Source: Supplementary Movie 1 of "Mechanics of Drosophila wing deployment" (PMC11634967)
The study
The authors combine several kinds of imaging, mechanical tests and modelling to study how the wings of newly emerged Drosophila melanogaster go from their form at emergence from the pupal case to the adult form.

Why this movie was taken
It is the basic whole-animal record of the process. A wild-type female (the paper's wild type is Oregon-R) was collected just after emergence, briefly anaesthetised with CO2, and glued by the dorsal thorax to a thin fibre (120 µm diameter) so that the wings were free to move. Imaging is bright-field in greyscale, with no fluorescent marker or stain. The file opens with a text title card. After that there are two panels: top (dorsal) view on the left, side (lateral) view on the right, filmed with two cameras. A timer in mm:ss is printed at top left and reads 09:51 in the last frame; the frame interval and the event taken as time zero are not stated. Scale bar 1 mm, drawn in the side-view panel.

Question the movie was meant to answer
How do the shape and position of the wings, and the rest of the body, look over time after emergence, seen from above and from the side?

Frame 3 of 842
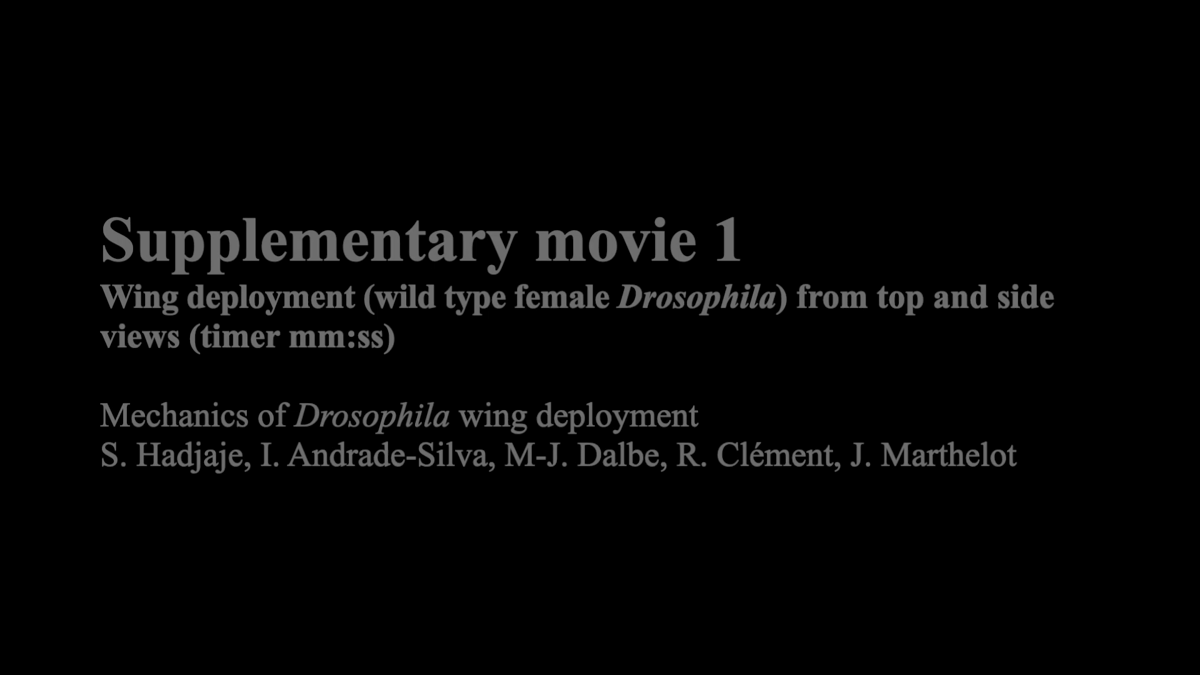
The wing of a newly emerged fly is a flattened sac: dorsal and ventral epithelial sheets, each covered by the cuticle it secreted in the pupa, with veins running between them as channels for haemolymph. From other work, the wing leaves the pupal case compactly folded, with much of the adult surface already built and stored in macroscopic folds and fine cuticle wrinkles. Deployment is therefore mainly hydraulic unfolding and unwrinkling rather than growth by cell division. The fly swallows air and contracts its abdominal muscles, raising haemolymph pressure and driving fluid into the wings. The hormone bursicon, released by CCAP-expressing neurons, promotes this behaviour and the later hardening of the cuticle. The wing cells subsequently die or detach and are cleared, and the two cuticle layers bond into a stiff blade (PMC2925898).

The experiment tethers a wild-type female by her thorax, leaving the wings free, so that their changing shape can be related to the abdomen and head from above and from the side. Without a marker, pressure, flow and cell behaviour can only be inferred from form and movement.

This frame is only the title card, naming the animal and the two views; it shows no fly, so the starting state of her wings remains unknown.

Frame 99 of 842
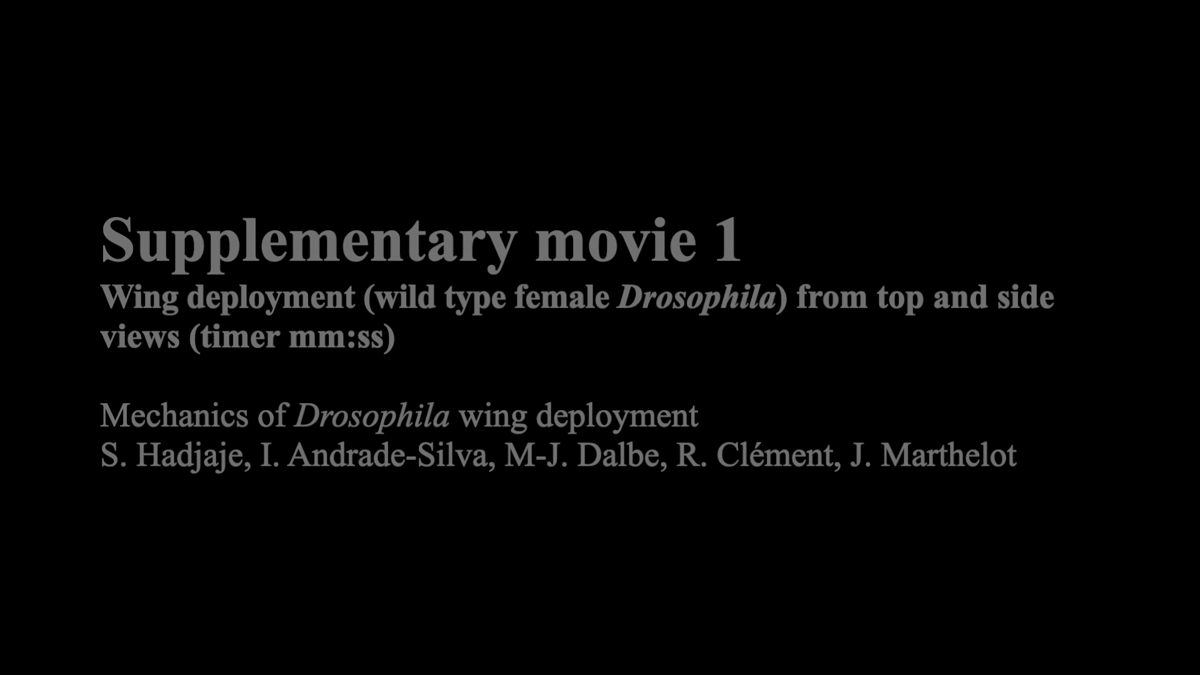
The fly has still not appeared: this whole interval is the title card, so it holds no evidence about her wings, abdomen or head, and no biological time can be assigned to it because the timer has not yet come on. The state in which her wings begin therefore remains open.

When she does appear, the most telling comparison will be between wing and body. If haemolymph pressure drives deployment, as other work indicates, the wings should spread while the abdomen changes shape, and they should open from folds over minutes, far too fast for cell division to supply the new area. Movement at the hinge alone could also reposition a wing, but it would not enlarge or flatten the blade, and having both dorsal and lateral views should help separate the two.

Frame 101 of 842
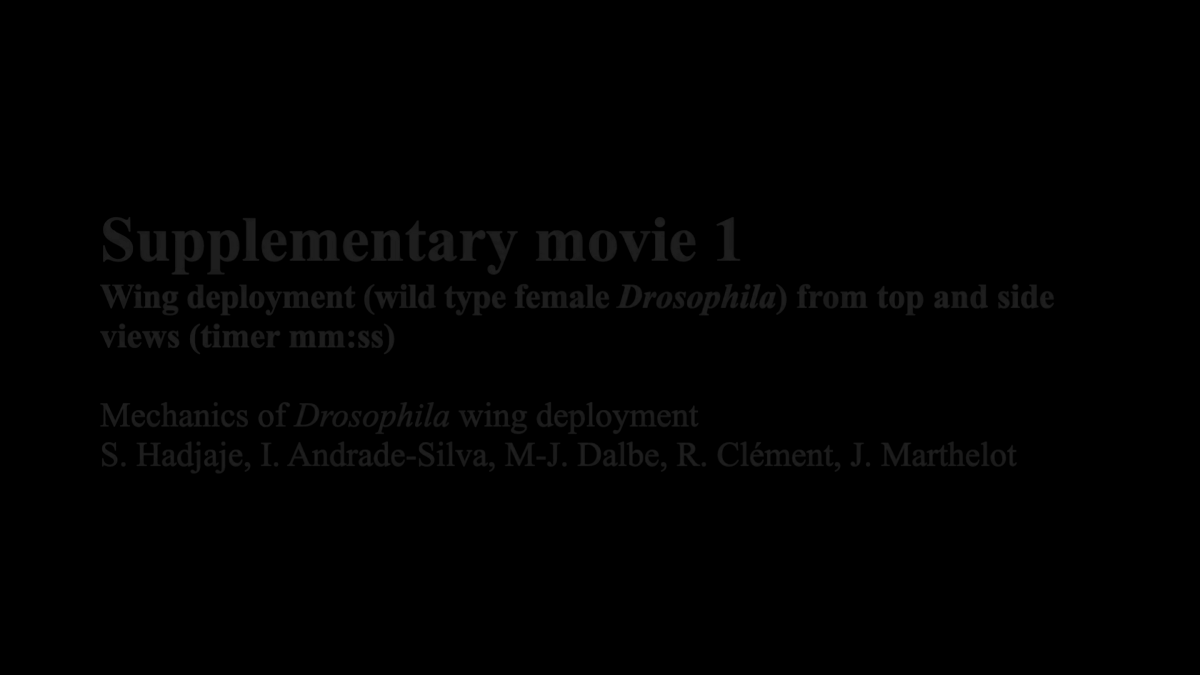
The fly is still out of view, so nothing about her wings, abdomen or haemolymph can be read from this interval. The title card is only fading out, an editing transition with no biological time attached, and her starting state remains unknown.

One point will matter once she appears. The timer's zero is not tied to a stated event, so her first visible posture need not be the onset of deployment. From other work, newly emerged flies often spend a variable period walking or resting before they commit to expanding their wings, with bursicon-releasing neurons helping set that switch, and handling or confinement can delay it. Brief CO2 and tethering could therefore affect when she starts. If her wings are still folded at first, that would fit a fly that has not yet raised her internal pressure; if they are partly open, the earliest phase has been missed.

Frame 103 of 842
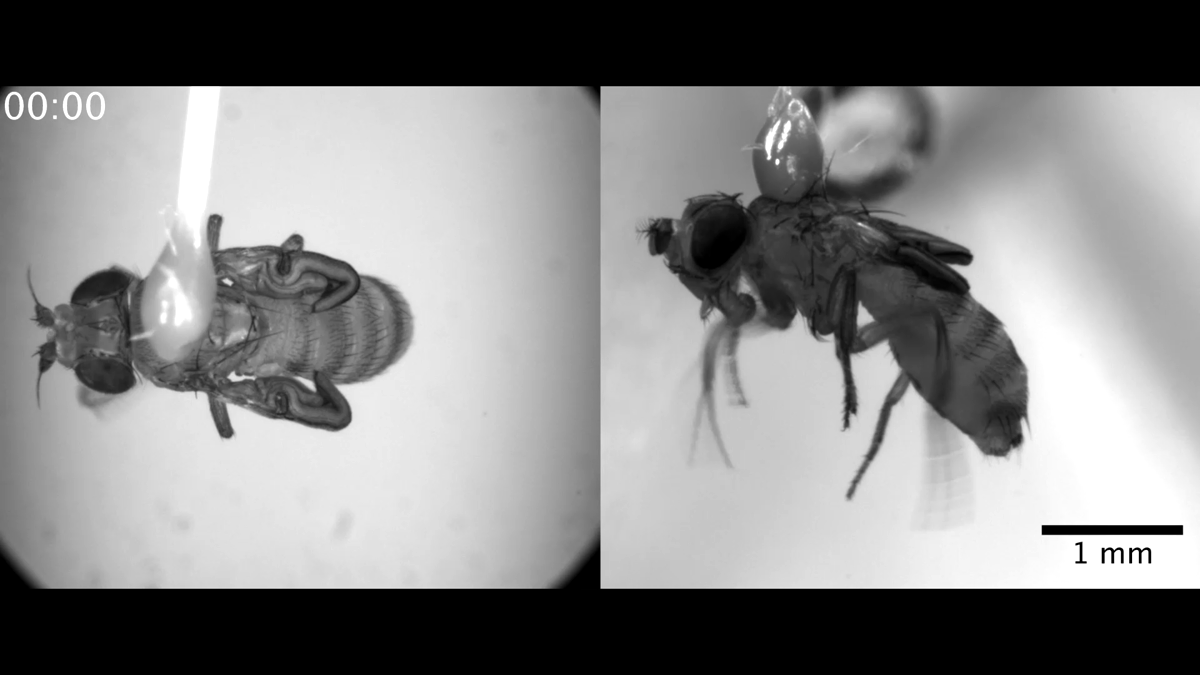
The fly starts with both wings still packed, so the movie catches her before the blades have visibly spread. From above, each wing doubles back in thick, looping folds near its tip. From the side, the wings are narrow, ridged straps about 1 mm long that end over the abdomen, where a deployed adult blade is typically over 2 mm and would reach past it. They look dark probably because light crosses several layers of folded, finely wrinkled cuticle. The similar folding on left and right suggests a packing pattern set in the pupa rather than random crumpling.

Her abdomen is long and tapering, with pale, widely spaced bristle bands, as expected of soft, untanned cuticle that can still change shape. Some legs are blurred by movement, so she is active after the CO2. Whether she has begun swallowing air or raising haemolymph pressure cannot be told from this single posture; it serves as the baseline.

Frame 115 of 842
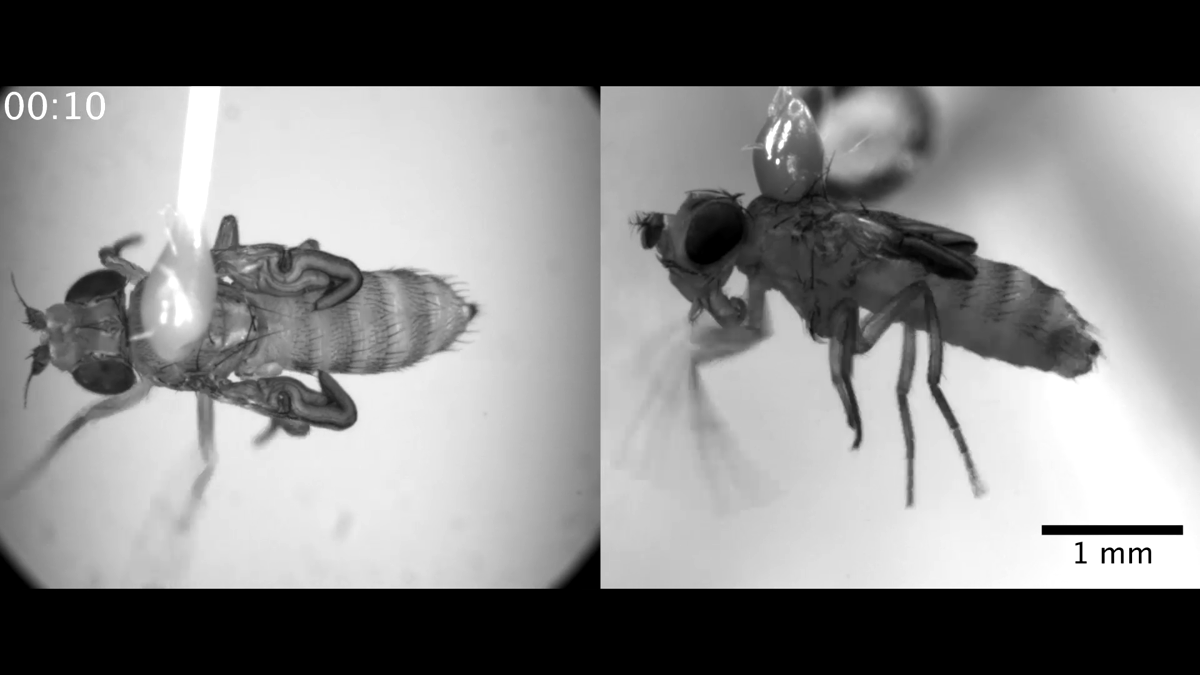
The fly is moving her abdomen and legs, but her wings have not begun to deploy. Seen from the side, the abdomen swings up from a steep downward droop in the first few seconds, holds roughly steady, then rises again at the end to lie nearly in line with the thorax. Segmental body-wall muscles acting through soft, flexible cuticle probably drive this. From above the abdomen seems to lengthen and its tip comes into view, but much of that is the loss of foreshortening as it lifts.

In the last posture the abdomen also looks slimmer from the side. This could be an early squeeze that raises haemolymph pressure, but a single posture change cannot distinguish that from simple stretching. Both wings keep the same loops and length, so any pressure rise has not been large or sustained enough to open the folds. The legs sweep repeatedly, so she is still in an active phase, perhaps searching for footing in the tether.

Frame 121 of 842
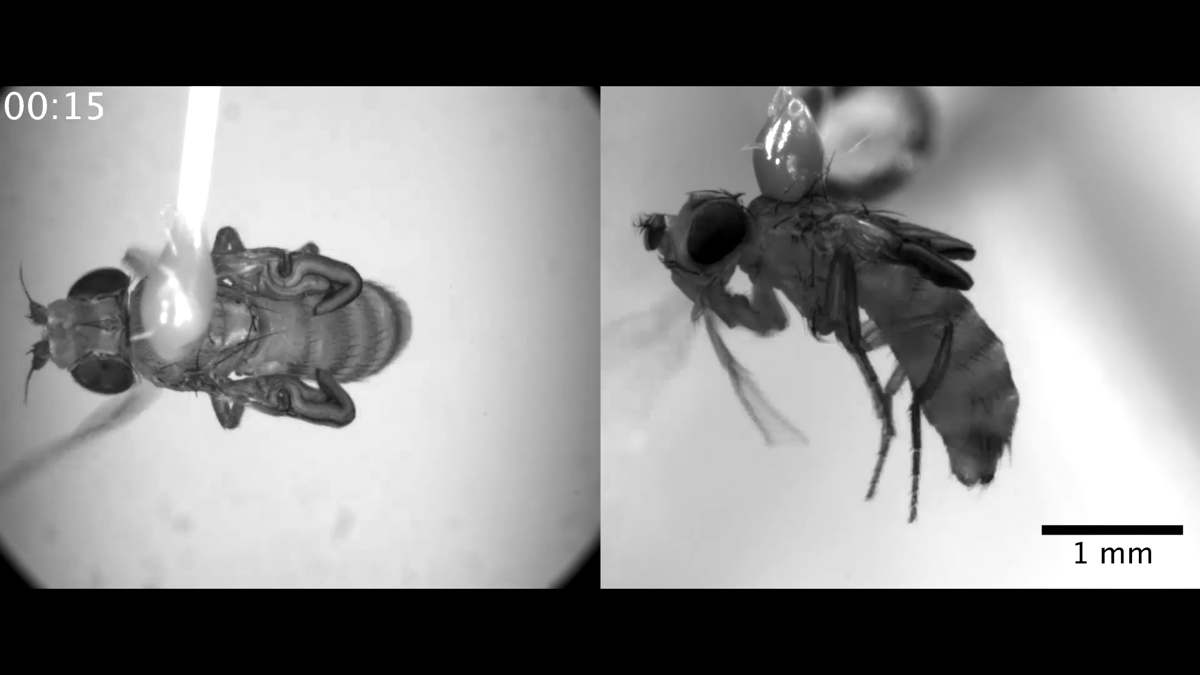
The fly now curls her abdomen back down, reversing the lift of the previous interval, and her wings stay folded. The bend comes in two quick steps: within about 2 s the abdomen drops from nearly in line with the thorax to a slant, holds there briefly, then swings to a steep droop. Ventral body-wall muscles probably pull it down against soft cuticle. The shorter, blunter abdomen seen from above is mostly foreshortening.

From the side the abdomen deepens again as soon as it drops, so the slimming noted earlier was reversible. This weakens the idea that it began a sustained squeeze and fits stretching with posture better, though a brief pressure pulse remains possible. Both wings keep their loops and length, so this bending has not opened the folds.

A hind leg sweeps up past the abdomen and then lies against its flank while the forelegs keep moving. This could be grooming or a search for footing; she has not settled into a still expansion posture.

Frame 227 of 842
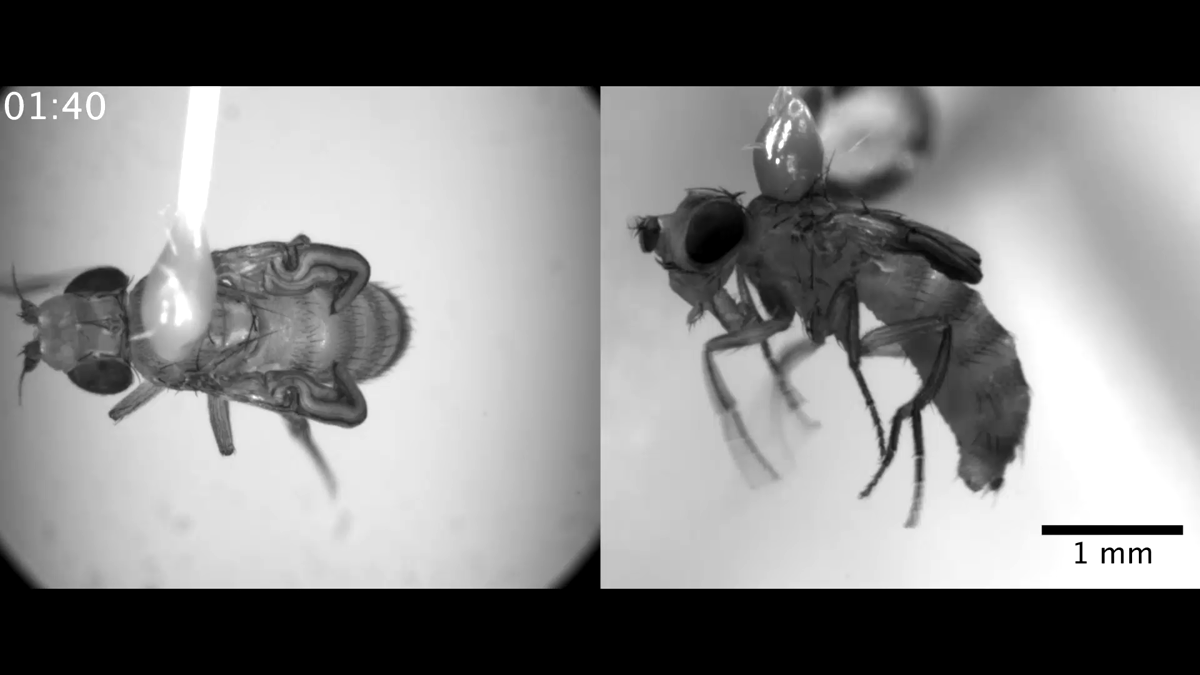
The front of the fly's head swells while her wings are still packed, probably because haemolymph pressure is beginning to rise. Seen from above, the frons between antennae and eyes fills out from a narrow, creased pad into a broader, smoother one by about 01:10, before any wing change. This is probably the ptilinum and soft frontal cuticle, a membrane that internal pressure can inflate. Head tilt adds little, since the eyes keep nearly the same outline.

Her abdomen keeps swinging between slanted and steep. From about 01:26 her hind legs repeatedly rise past the wings, and at 01:36 they sweep round the left wing tip and the end of the abdomen, probably grooming. Within 2 s the tip loops of both wings are broader and more angular, the first clear change in wing shape. The matching change on both sides fits early pressure loosening the folds, but its timing suggests that the leg strokes, or abdomen contact, helped. The blades remain folded and far from adult size, so this is at most the start of deployment.

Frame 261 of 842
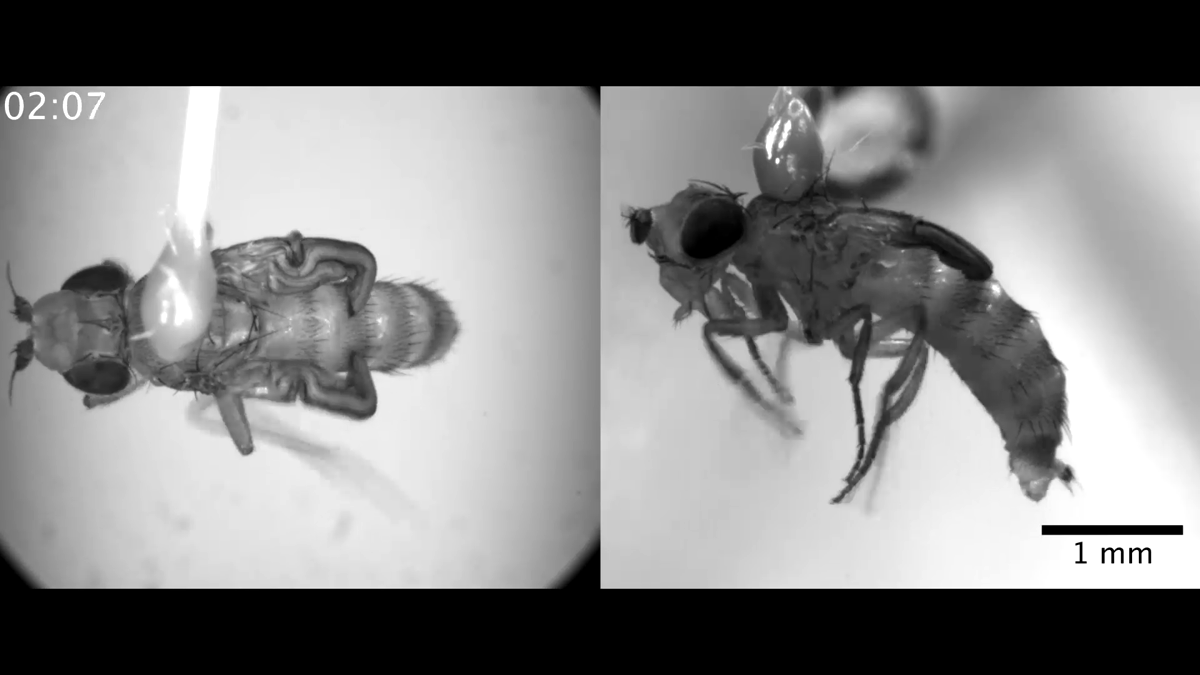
The fly now probably builds sustained pressure: her abdomen becomes long and slim, the front of her head inflates into a smooth dome, and her wings loosen a little more. Between 01:40 and 02:07 the abdomen lengthens and partly straightens in the side view, and its segments draw farther apart. The soft terminalia come out by 01:43, are briefly drawn in as the abdomen dips at 01:51 to 01:52, and stay out from about 01:54. The dome is probably the ptilinum filled with haemolymph. Her proboscis hangs extended, which would fit air swallowing, although pumping cannot be seen at this frame rate. In another fly of this study a similarly domed head accompanies pharyngeal air pumping and abdominal contraction.

A squeeze on one shared body cavity explains head, abdomen and terminalia together better than the earlier posture changes did. Both wings keep their major loops, but the outer bends open further and the distal limbs become more angular from above. From the side the ridges merge into a smoother profile and the tip creeps less than 0.1 mm backward. Her legs still sweep beside and behind the wings, so contact may contribute.

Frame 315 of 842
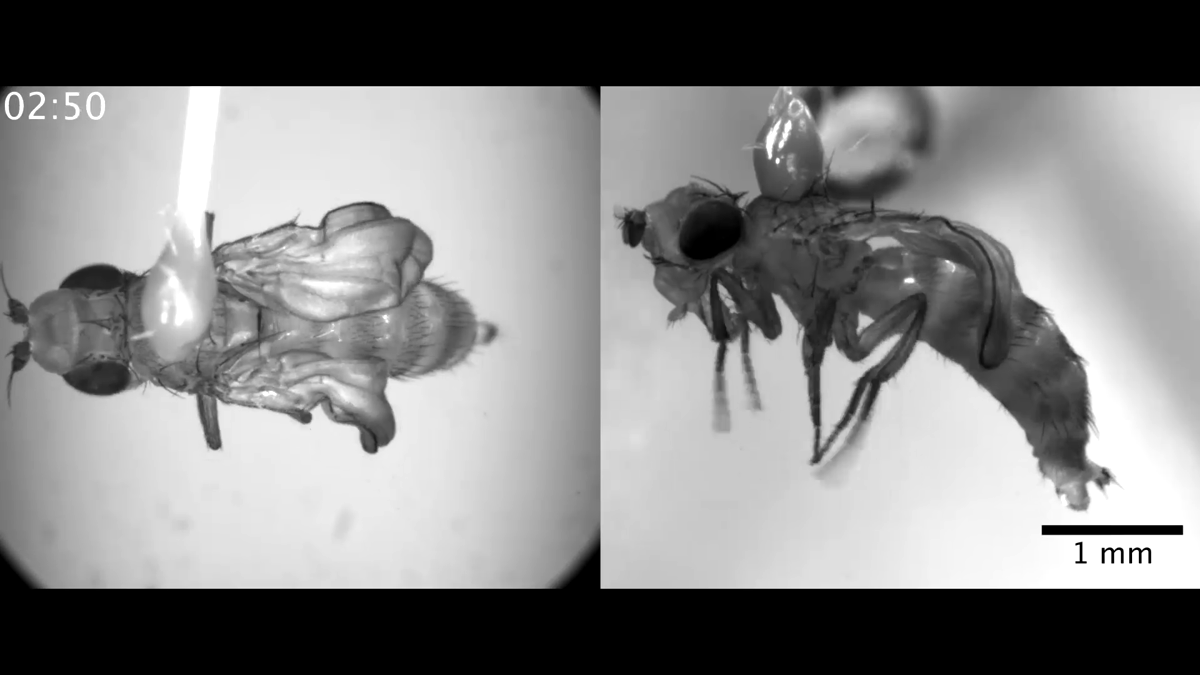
The fly's wings now open in earnest, in sudden steps rather than smoothly, so pressure is probably acting together with strokes of the hind legs. Their main loops hold until 02:21. The right wing's distal bend swings open by 02:23 as a hind leg sweeps past the wing tips; the left follows by 02:28 with a hind leg lying along it. Both refold into blunter packets as the legs rise beside them at 02:31 to 02:34, then hardly change for several seconds. The largest jump comes between 02:45 and 02:47: legs are raised across the wings, and the right wing becomes a broad, lightly pleated blade, with its projected area from above roughly doubled. The left wing keeps a sharp kink and curled tip, although the tip has moved about 0.6 mm down the flank.

Hinge rotation could not remove folds. Haemolymph probably inflates the space between the two sheets; in another fly of this study, measured internal pressure stayed near 3 kPa while the wings opened, also unevenly. The study's pulling tests found that large folds open under almost no force, so a light leg stroke could release one that is caught, and chance contact could explain the left-right lag. Coincidence cannot prove this.

The abdomen stays extended with terminalia out and the head dome is full, consistent with sustained pressure.

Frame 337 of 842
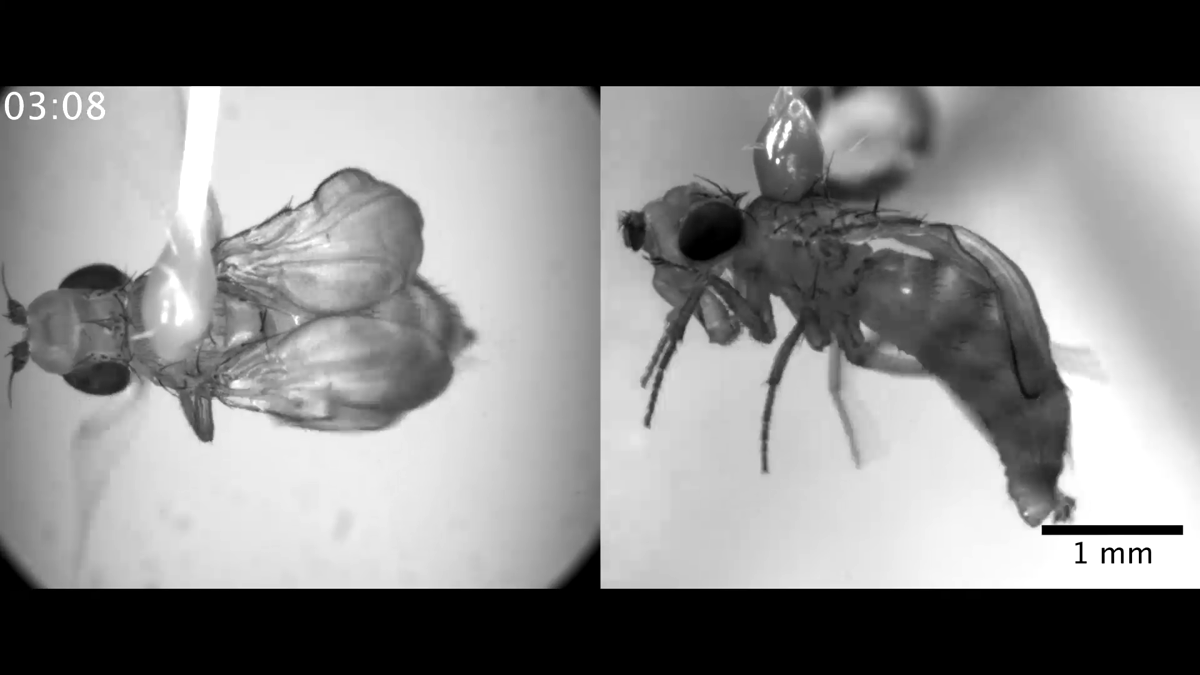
The left wing now catches up as one of the folds that held it back gives way. Its distal kink holds until 02:56, then springs open within about 2 s into a broad, square-ended blade by 02:58, with the leading edge still turned over near the tip. Little more opens until 03:06. The right wing mainly widens and rounds, its veins fanning across a flatter surface, though a notch persists in its leading margin. Such an abrupt release, long after the right wing opened, suggests local resistance in the fold rather than a lasting difference in haemolymph supply; no leg is seen on this wing at the moment of release, so pressure alone may have sufficed.

At 03:08 a hind leg sweeps behind the abdomen and the left wing blurs, drawn inward and backward over the body. It therefore looks longer and smoother than its neighbour, but this is a moving blade seen curved along the abdomen, so its notch cannot be judged. At the same moment the abdomen drops steeply and looks slimmer, which partly reflects posture. Both blades still arch over the abdomen, so they have spread but have not become flat.

